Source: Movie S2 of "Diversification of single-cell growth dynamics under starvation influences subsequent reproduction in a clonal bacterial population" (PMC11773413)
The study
The authors grow Escherichia coli in microchambers etched in a coverslip and covered by a semipermeable membrane, so that the medium can be switched while the cells stay in place. They film microcolonies by time-lapse microscopy and track individual cells and their lineages.

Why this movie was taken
It follows one representative wild-type (MG1655 reporter strain) microcolony at 30°C with a shorter low-nutrient period (1 day) than in the main experiment (3 days). Medium is M63 minimal medium with 0.02% glucose until 6 h, without glucose from 6 to 30 h, then with 0.02% glucose again. Cells make sfGFP from a constitutive promoter, shown in grey; it marks the cell area for outlining and tracking and is not a reporter of nutrient state. Single panel. The printed clock (h:min:s) runs from 00:00:00 to 40:20:00, with the glucose condition beside it. Frames were taken 10 or 20 min apart, depending on the stage. Scale bar 5 µm.

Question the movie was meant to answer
How do individual cells in a clonal microcolony grow and divide in each of the three periods, and how alike or different are they?

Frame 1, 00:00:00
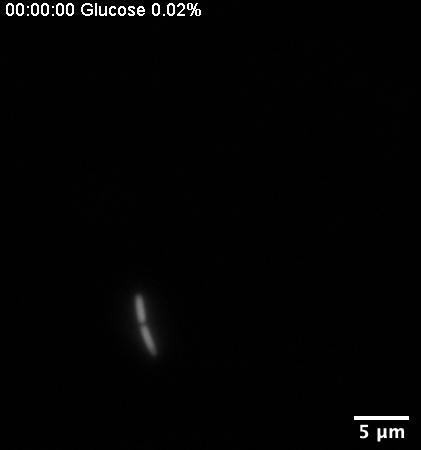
The microcolony starts as two *E. coli* rods lying end to end, each about 2.5–3 µm long and under 1 µm wide. They are probably sisters from an earlier division: their facing poles nearly touch, the sfGFP signal drops between them, and they meet at a slight angle, as daughters often do after the septum has closed. A single frame cannot show how long ago they divided, or whether the envelopes have fully separated.

In glucose minimal medium, *E. coli* imports sugar through the phosphotransferase system and makes all its amino acids and nucleotides from it. Ribosomes turn that supply into biomass, the rod lengthens by inserting wall along its sides, and FtsZ assembles a division ring at midcell once the chromosome has replicated and segregated. At 30°C on this medium, a doubling should take roughly one to a few hours. The constitutive sfGFP fills the cytoplasm and so outlines each cell, with similar brightness in both here.

Glucose is present now and will be withdrawn from 6 to 30 h. In other work, carbon loss raises ppGpp and cuts ribosome synthesis, slowing growth. With everyone sharing genotype and chamber, the experiment asks how much siblings differ as they grow, endure the loss and resume. Growth itself cannot yet be judged.

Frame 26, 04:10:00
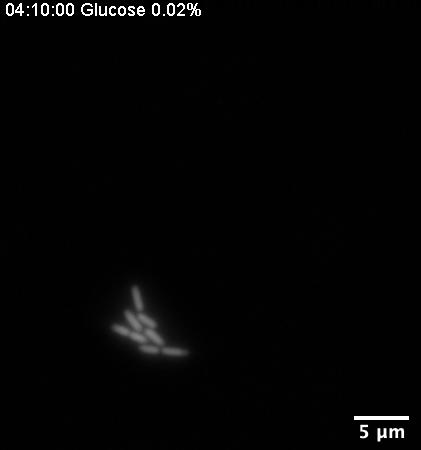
The colony is in steady growth on glucose, going through two complete rounds of division, from two cells to eight. Each rod elongates to about 3.5 µm and splits near its middle into daughters of roughly 2 µm, so division keeps pace with growth; the total cell area doubles about every 140 minutes. The upper founder divides between 0:40 and 1:20 and the lower one by 2:00. About two hours later, both upper daughters divide by 3:30 and the lower pair by 4:10. Generation times are therefore similar, and the upper lineage keeps its lead, probably inherited from a difference in the founders' cell-cycle stage. Both founders were longer than these newborns and divided early, so they were probably mid-cycle at the start.

Sustained sfGFP brightness suggests synthesis roughly offsets dilution by growth. As the rods lengthen against neighbours, the end-to-end chain buckles and daughters slide side by side, probably through growth pressure and adhesion under the membrane rather than swimming.

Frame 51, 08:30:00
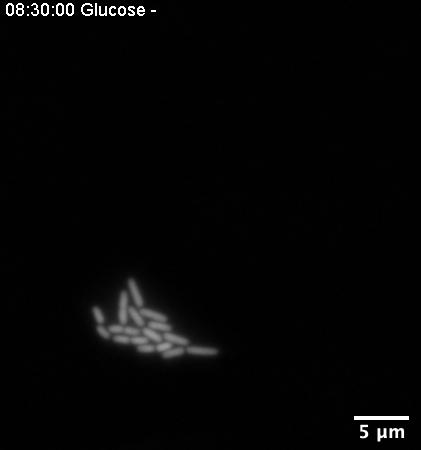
The colony goes from steady growth to nearly halted growth within about half an hour of losing glucose, yet cells already committed to dividing finish doing so. On glucose the rods keep lengthening, and eight cells become about thirteen by 6:30. Afterward, elongation nearly stops: the outermost rod gains only about 20% in two hours, whereas the uppermost cell gained roughly half its length between 4:10 and 5:30.

Four more divisions still occur, by 7:10, 7:50 and 8:30, bringing the count to about seventeen. These are reductive: cells split with little further growth, leaving several daughters around 1.3–1.6 µm, against roughly 2 µm before. Probably their chromosomes had already replicated and segregated, so FtsZ-driven septation needed little new biomass, while ppGpp probably curbed ribosome synthesis. Residual glucose, re-used acetate or recycled cell material could fund the slight growth.

Siblings now diverge: some rods near 3 µm have not divided, perhaps caught earlier in their cycle. Slightly brighter sfGFP fits reduced dilution with continuing maturation or synthesis.

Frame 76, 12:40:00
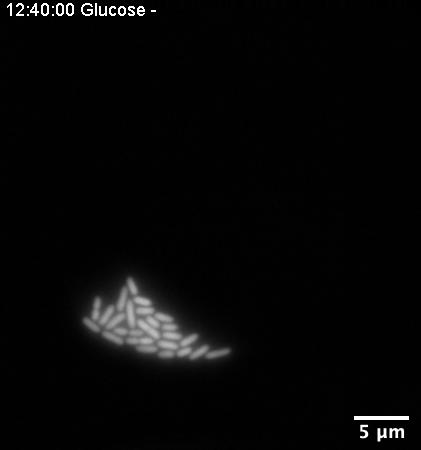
The colony has resumed slow growth after its pause of about two hours, more than six hours after glucose was removed. From 8:30 its footprint grows by about a third, a doubling time of roughly eight to nine hours against a little over two on glucose, and about seventeen cells become roughly twenty-seven. The outermost rod divides by 9:50, and its outer daughter then lengthens from about 1.6 to 2.3 µm by 12:40.

A pause followed by slower growth resembles the lag before *E. coli* turns to a second carbon source, such as acetate it excreted earlier, but trace medium carbon, glycogen or recycled cell material could also feed it; the movie cannot say which.

The upper rods near 3 µm that had lagged also divide, mostly by 10:30, so they were delayed rather than arrested. Some short daughters low in the colony regrow and divide by 12:40, which completing earlier cycles cannot explain.

Siblings differ: a far-left rod is only now constricting, while two central rods remain long. Rising sfGFP brightness suggests synthesis outpaces the slowed dilution, though crowding adds some stray light.

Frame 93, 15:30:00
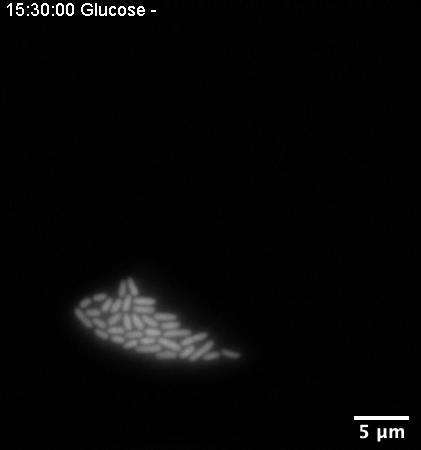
The colony still grows and divides slowly more than nine hours after glucose removal, going from about twenty-seven cells to about thirty-four. The outermost rod lengthens, constricts by 13:40 and splits by about 14:10. Its two daughters total roughly 3.3 µm at 15:30, against 2.3 µm at 12:40, so its biomass accumulates about as slowly as in the last interval rather than stalling. Sustained growth favours a continuing trickle of carbon over a one-off reserve, though glycogen or recycling could contribute.

Siblings spend this growth differently. The far-left rod completes its constriction, its neighbours divide, and both long central rods split, many yielding daughters near 1.5 µm. Several rods toward the outer tail instead elongate by a third without dividing, probably because they are earlier in their cycles.

After 14:30, sfGFP dims across all cells together, too abruptly for growth dilution and probably from focus or illumination; brightness is therefore weaker evidence for synthesis than I earlier suggested.

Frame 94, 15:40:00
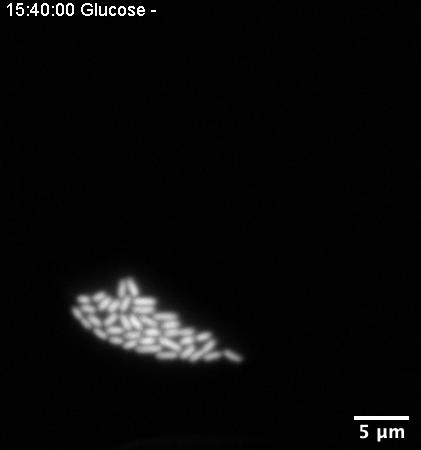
The colony is still completing divisions almost ten hours after glucose removal. Two neighbouring rods in the right half, each about 2.5 µm long and at most faintly pinched one frame ago, have each become two daughters near 1.3–1.5 µm. That takes the colony to about thirty-six cells. One pair has moved apart and lies offset, so these are real separations, although sharper focus may make the septa look more sudden than they were. Septation was probably well under way already, since the final splitting of the wall needs little new biomass. The far-left rod is pinched at its middle and may be next, while equally long neighbours remain undivided.

Cells on the left edge and the outermost rod pivot with little lengthening, probably because contacts shift under the membrane. Altogether the cells move about as much as they earlier did in forty minutes, so the preparation was probably disturbed here, or more time passed than the printed ten minutes; these cannot be read as fast divisions.

sfGFP brightens in every cell at once by about 40%, too fast for synthesis at this growth rate, supporting an imaging cause for the earlier dimming.

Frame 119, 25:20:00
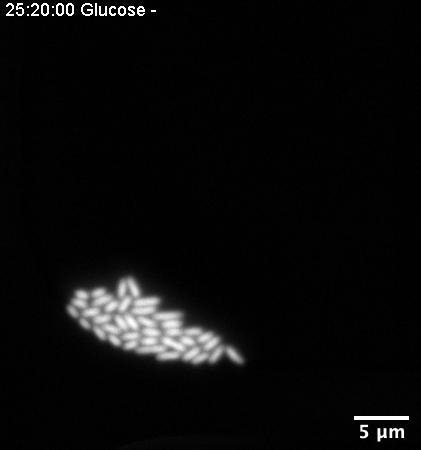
The colony has moved from slow growth into near-standstill, ending about nineteen hours after glucose removal. The pinched far-left rod and a long rod near the outer tail each split, both apparently by 18:20, giving about thirty-eight cells. I can make out no further division over the next seven hours, whereas about seven cells were added between 12:40 and 15:30.

Growth does not stop evenly. Several rods along the upper right edge creep from about 2–2.2 to 2.4–2.7 µm without dividing, and the outermost rod lengthens slightly, while the two topmost rods hardly change. The remaining carbon probably goes mostly to maintenance, with too little biosynthesis to start or complete septation, though blocked replication could also hold back the longer rods.

This slowdown weakens my case for a steady carbon trickle and better fits a dwindling supply, such as acetate or internal reserves. No cell visibly lyses and all retain sfGFP, so envelopes look intact, though this does not prove viability.

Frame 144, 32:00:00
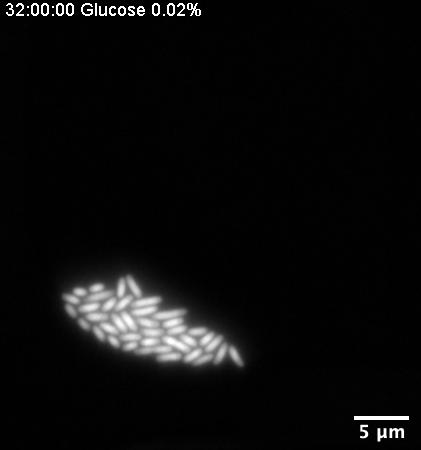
The colony stays at a near-standstill until glucose returns at 30 h. Growth then resumes within two hours, but unevenly and through elongation before division. From 25:20 to 30:00 its footprint gains only about 3%, and it is still flat at 31:00. Lengthening first becomes measurable around 31:00–31:30, and by 32:00 the footprint is about 6% larger. One rod in the upper left has gone from about 1.9 to 2.6 µm and a long one on the lower edge from about 2.6 to 3.1 µm. The latter shows a faint dip at its middle, already hinted at before glucose returned, and may be two cells. Several short rods at the left end and the outermost rod barely lengthen. No other new division is clear, so the count is thirty-eight or thirty-nine.

This prompt response shows these growing cells are viable and were limited mainly by carbon. Falling ppGpp is probably letting ribosome synthesis restart, while most rods, born short, must regain size before dividing. The slower siblings may hold fewer ribosomes or less energy reserve, or carry more damage to repair. The two fastest rods are also dimmer than neighbours, consistent with growth diluting sfGFP faster than synthesis replaces it.

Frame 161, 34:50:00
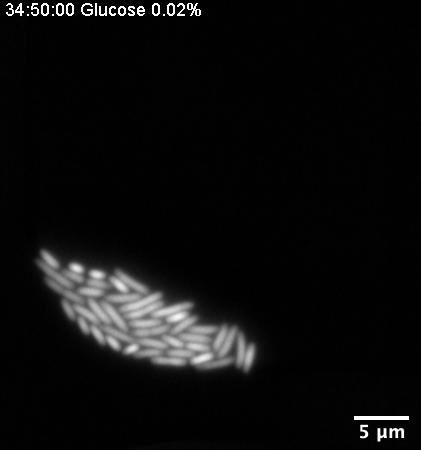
The colony is now regrowing as two kinds of cell: a majority that elongates steadily and a few that still barely grow almost five hours after glucose returned. Its footprint has grown by almost half since 32:00. The clearest contrast is the topmost pair, where one rod lengthens from about 2.4 to 3.6 µm while its neighbour stays near 2 µm. Two stubby cells on the upper left edge and one on the lower edge remain about 1.3–1.5 µm.

Growers dim while these laggards stay bright, as expected if growth dilutes sfGFP faster than synthesis replaces it. Because adjacent cells differ, poor glucose access is unlikely; laggards probably restart ribosome synthesis or metabolism later. In other *E. coli* cultures, cells slow to regrow from stationary phase carried likely protein aggregates and grew once these dissolved [PMC8858994], so damage under repair is another explanation.

Division resumes. The leading upper-left rod and a long central one split by about 34:20, and the long lower-edge rod is now clearly two cells, giving roughly 41, while other growers reach 3 µm or more undivided. Some earlier slow rods, including the outermost, now elongate, so they were delayed rather than arrested.

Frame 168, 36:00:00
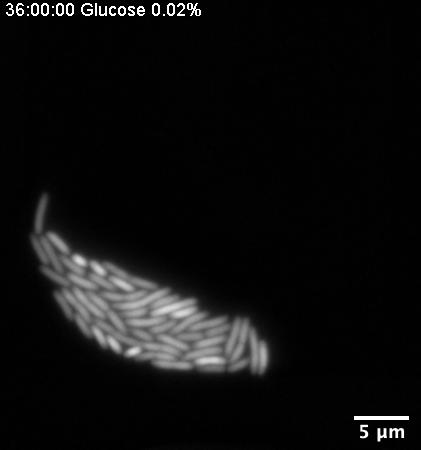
The colony has entered vigorous regrowth about six hours after glucose returned, with division now catching up with the earlier elongation. Several rods that had passed 3 µm split, among them one on the upper edge and one on the lower edge near the outer tail, bringing the count to roughly fifty from about forty-one. The footprint grows by a third in 70 minutes, close to the rate before withdrawal, so ribosome pools have probably recovered.

The laggards diverge further. The bright rod of the formerly topmost pair finally lengthens, from about 2.1 to 2.7 µm, and one stubby upper-edge cell goes from about 1.5 to 1.9 µm, so both were delayed rather than dead. The other upper-edge stub and the one on the lower edge gain only about 10%, near the measurement limit, and stay bright; their viability remains unresolved.

A dim, fast-growing rod slides past the bright rod at the upper left and pivots outward, reaching about 3.9 µm. Its base stays beside the colony, so pressure from growing neighbours is more likely than swimming.

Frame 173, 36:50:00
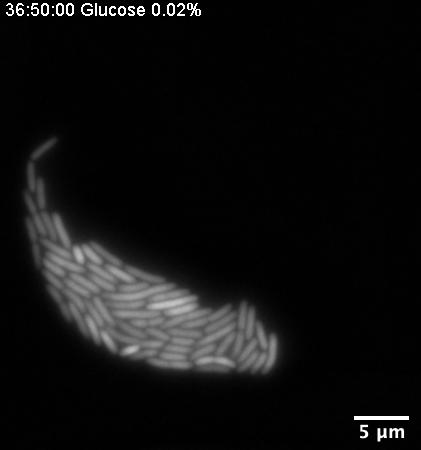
The colony is now in full regrowth, and many rods that regained length earlier are dividing, taking the count from about fifty to roughly sixty-five. The dim rod protruding from the upper left elongates from about 3.9 to 5 µm, then splits by 36:40 into daughters that hinge apart at the new poles. Their combined length at birth is about 40% above the starting length after 40 minutes, faster than the colony grew before starvation. The two rods behind it, a left-edge rod and several upright rods in the outer tail also divide.

Brighter, late-starting rods are catching up: the one at the upper left goes from about 2.7 to 3.3 µm, and one on the lower edge near the tail from 2.5 to 3.5 µm, bowing as neighbours press on it. Brightness therefore probably records past slow growth rather than present rate, with growth now diluting the stored sfGFP. Both remaining stubs are also awakening: the lower-edge one lengthens by about 15–20%, part of a steady gain since about 35:00, and the shortest upper-edge one by about 10%, mostly after 36:30. Their restart times thus differ, even though both began equally short and bright.

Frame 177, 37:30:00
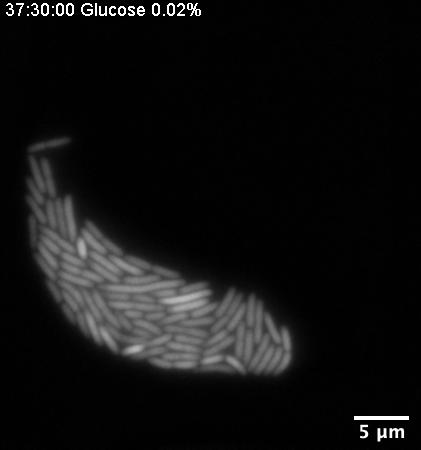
Even the slowest stubs are now growing steadily, about seven and a half hours after glucose returned, while the leading lineage is already near its next division. The bright lower-edge stub and the upper-edge stub each lengthen by roughly 12–16% in 40 minutes, against about 21% for the colony as a whole. They are therefore viable, which I had left unresolved. Their lags look like a delayed restart of biosynthesis, though reversible damage that first had to be repaired, as described in *E. coli* regrowing from stationary phase [PMC8858994], would look the same here.

The tip rod, born only by 36:40, lengthens from about 2.7 to 3.9 µm and is pinched near its middle, implying a doubling in roughly 90 minutes, faster than the pre-starvation colony average of about 140. Late starters also divide: the bowed lower-edge rod splits by about 37:20, its daughters hinging at their new poles. An upper-edge rod and the outermost rod split too, bringing the count to perhaps 75–80. One central rod or unresolved chain reaches about 7.5 µm without a clear septum, so division timing still varies.

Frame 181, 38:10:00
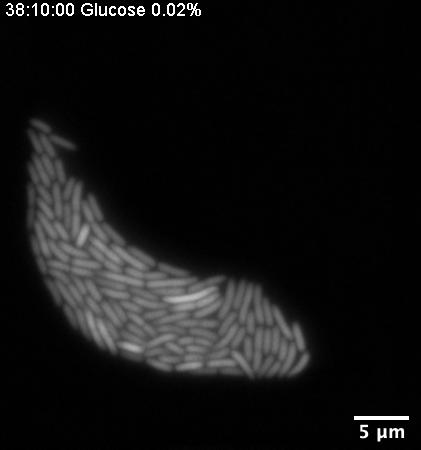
The colony is regrowing exponentially, and many rods reach division size within 40 minutes, taking the count from about 75–80 to roughly 100 while its footprint grows by about 23%. The very long central rod shows a clear midcell septum by 38:00 and becomes two cells of about 4.2 µm. It was therefore delayed, not blocked, in dividing. Daughters this long probably carry several chromosome copies and could divide again soon.

The tip rod completes its constriction by about 37:50. Its daughters, slightly unequal and about 2.2 and 2.5 µm by 38:10, stay roughly end to end and swing together toward the colony. Rods behind them split too, while a bright central rod near 5 µm bows, still undivided.

The last stubs keep growing, the upper from about 1.8 to 2.1 µm and the lower from 2.0 to 2.3 µm. That is some 15%, against 23% for the whole colony, so they are awake but still trailing. Both swivel as growing neighbours push past, and the colony spreads at both ends, consistent with growth pressure.

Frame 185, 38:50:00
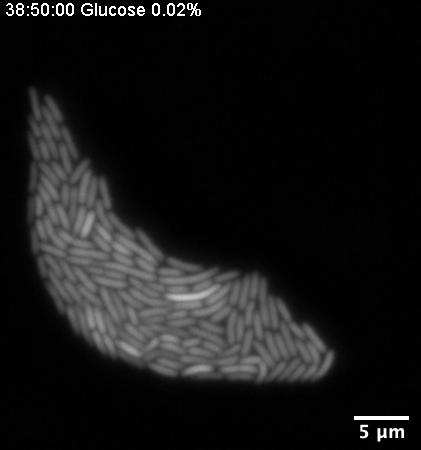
The colony is still growing exponentially, reaching perhaps 120–130 cells with a footprint about 24% larger in 40 minutes, and growth pressure is now reshaping it. Its upper tip advances almost 3 µm and its outer tail more than 2 µm. The two daughters at the tip lengthen from about 2.1 to 2.7 and 2.4 to 2.9 µm and swing into line with neighbouring rods, and a rod beside them is pushed ahead.

A rod low in the tail bends into a hook as neighbours press on it, and one on the inner edge pivots outward, suggesting that packed cells store elastic strain or relieve it at free edges.

The two long central daughters grow from about 4.2 to 5 µm without a clear septum, so division still lags growth there. The upper stub gains about 20%, now close to the colony's pace, and the lower about 12%, still trailing. The bowed bright rod gains less than 10% and stays near 5 µm; its narrower, brighter sfGFP probably reflects slow dilution, together with squeezing or tilting, rather than new synthesis.

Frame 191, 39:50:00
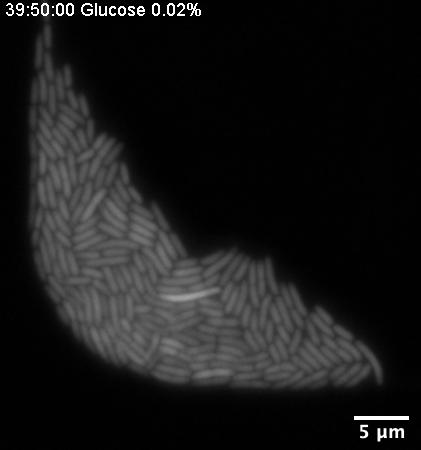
The colony is still growing exponentially, and its expansion is being channelled toward its ends and inner edge. The upper tip advances more than 6 µm and the outer tail about 4 µm, while the convex side hardly moves and flattens. The chamber wall confines that side: its curved outline is faintly visible along it. Packing prevents an exact count, perhaps 180–200 cells.

The upper stub now grows as fast as the colony: it lengthens steadily from about 2.3 to 3.3 µm, over 40% in an hour, and its sfGFP falls toward its neighbours'. Its delay was therefore mostly in restarting, not a lasting slow rate. A bright rod farther along the lower edge, not the lower stub, also grows, from about 2.7 to 3.5 µm. By contrast, the bowed bright rod hardly lengthens, straightens and stays brightest, so slow dilution probably contributes to its brightness alongside the squeezing I suggested.

The outermost rod lengthens by about 60% and swings around the tail, bending as neighbours push it.

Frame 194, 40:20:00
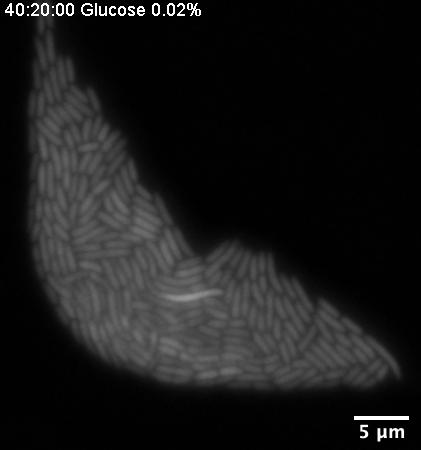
The colony ends the movie still growing. A late-starting cell now completes its first division since starvation, while one sibling remains markedly slow. The former upper stub, last among those I followed to start elongating, shows a gap at its middle by about 40:10 and appears to become two daughters. Its ability to divide argues against lasting damage, though not against damage it first repaired. The bright lower-edge rod, about 3.4 µm long, also becomes two daughters of roughly 1.8–1.9 µm by about 40:00. It was no late starter: it was born in a division near 37:10, so its cycle took almost three hours, slower than the leaders'.

The brightest central rod stays near 5.5 µm, takes on a slight S-shape as neighbours press on it, and shows no septum. It probably has a persistent growth or division defect, though why is unclear.

The outer tail advances about 1.6 µm and its curved outermost rod straightens along the inner edge. The upper tip leaves the field, so an exact count is impossible, but more than 200 cells is plausible. Central outlines blur while edge cells stay clearer, perhaps because compressed cells tilt or overlap under the membrane, though local defocus could look similar.

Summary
*E. coli* turns glucose into ribosomes, wall and DNA, and divides when its cell cycle allows, so cell number and length report carbon supply. On glucose, two founders became eight cells by 4:10 and about thirteen by 6:30, with colony area doubling every 2.3 hours or so. After withdrawal at 6 h, elongation almost stopped for about two hours while committed cells still divided. From about 8:30 the colony resumed slow growth, doubling in roughly eight to nine hours, and reached about thirty-four smaller cells by 15:30. It had about thirty-eight by 18:20, then nearly stood still until 30 h, probably as leftover or recycled carbon ran down; ppGpp probably restrained ribosome synthesis. No lysis was visible.

When glucose returned, some rods lengthened from about 31:00–31:30, and division had clearly resumed by 34:20. By 34:50 growers were dimming while short laggards stayed bright. From about 36:00 the colony grew at its original rate, and a leading rod doubled in roughly 90 minutes. The last stubs began elongating between about 35:00 and 36:30. By 40:20 more than 200 cells were plausible, and growth pressure had driven the colony outward along its confining wall.

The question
The movie answers it partly: clearly as a qualitative picture, not as rate distributions. On glucose, cells are alike, with similar cycle times offset by probable cell-cycle stage (00:00–4:10), though few cells are seen. Without glucose, all slow, but siblings differ in when they divide and how much they lengthen (8:30–25:20). After glucose returns they differ most: visible growth starts within two hours in some and only after five to six and a half in others (32:00, 34:50, 36:50), yet the stubs I followed all grow and one appears to divide by 40:10. One colony, crowding and approximate outlines limit counts, and the step at 15:40 may hide a longer gap; full lineage tracking is needed.

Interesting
1. Cell number nearly tripled and colony area about doubled after glucose removal, following a two-hour pause. Early reductive divisions explain part of the count, but short daughters regrew, implying some carbon source, perhaps reached by a diauxic-like switch. In the companion three-day movie a wild-type colony also paused, for far longer, then grew slowly. I am confident of the growth, unsure of the source; mutants in acetate, glycogen or fatty-acid use, and measuring residual carbon, would test it.

2. Laggards stayed bright as growers dimmed, here and in the companion movies, so stable sfGFP may record dilution and therefore past growth. This is moderately certain, since focus and crowding also alter brightness. Why they lag is open: low ribosome content, or damage awaiting repair, as linked to delayed regrowth in other *E. coli* cultures [PMC8858994]. Ribosomal and aggregate reporters could separate these.

3. One bright central rod reached about 5.5 µm undivided at 40:20 and hardly grew after about 39:00, while a dimmer 7.5 µm rod divided by 38:00. The bright rod could have DNA damage, delayed septation or mechanical constraint from squeezing neighbours. Its slow late growth is fairly clear; the cause is speculative. Reporters for SOS, FtsZ and nucleoids, with longer filming in wider chambers, could distinguish these.

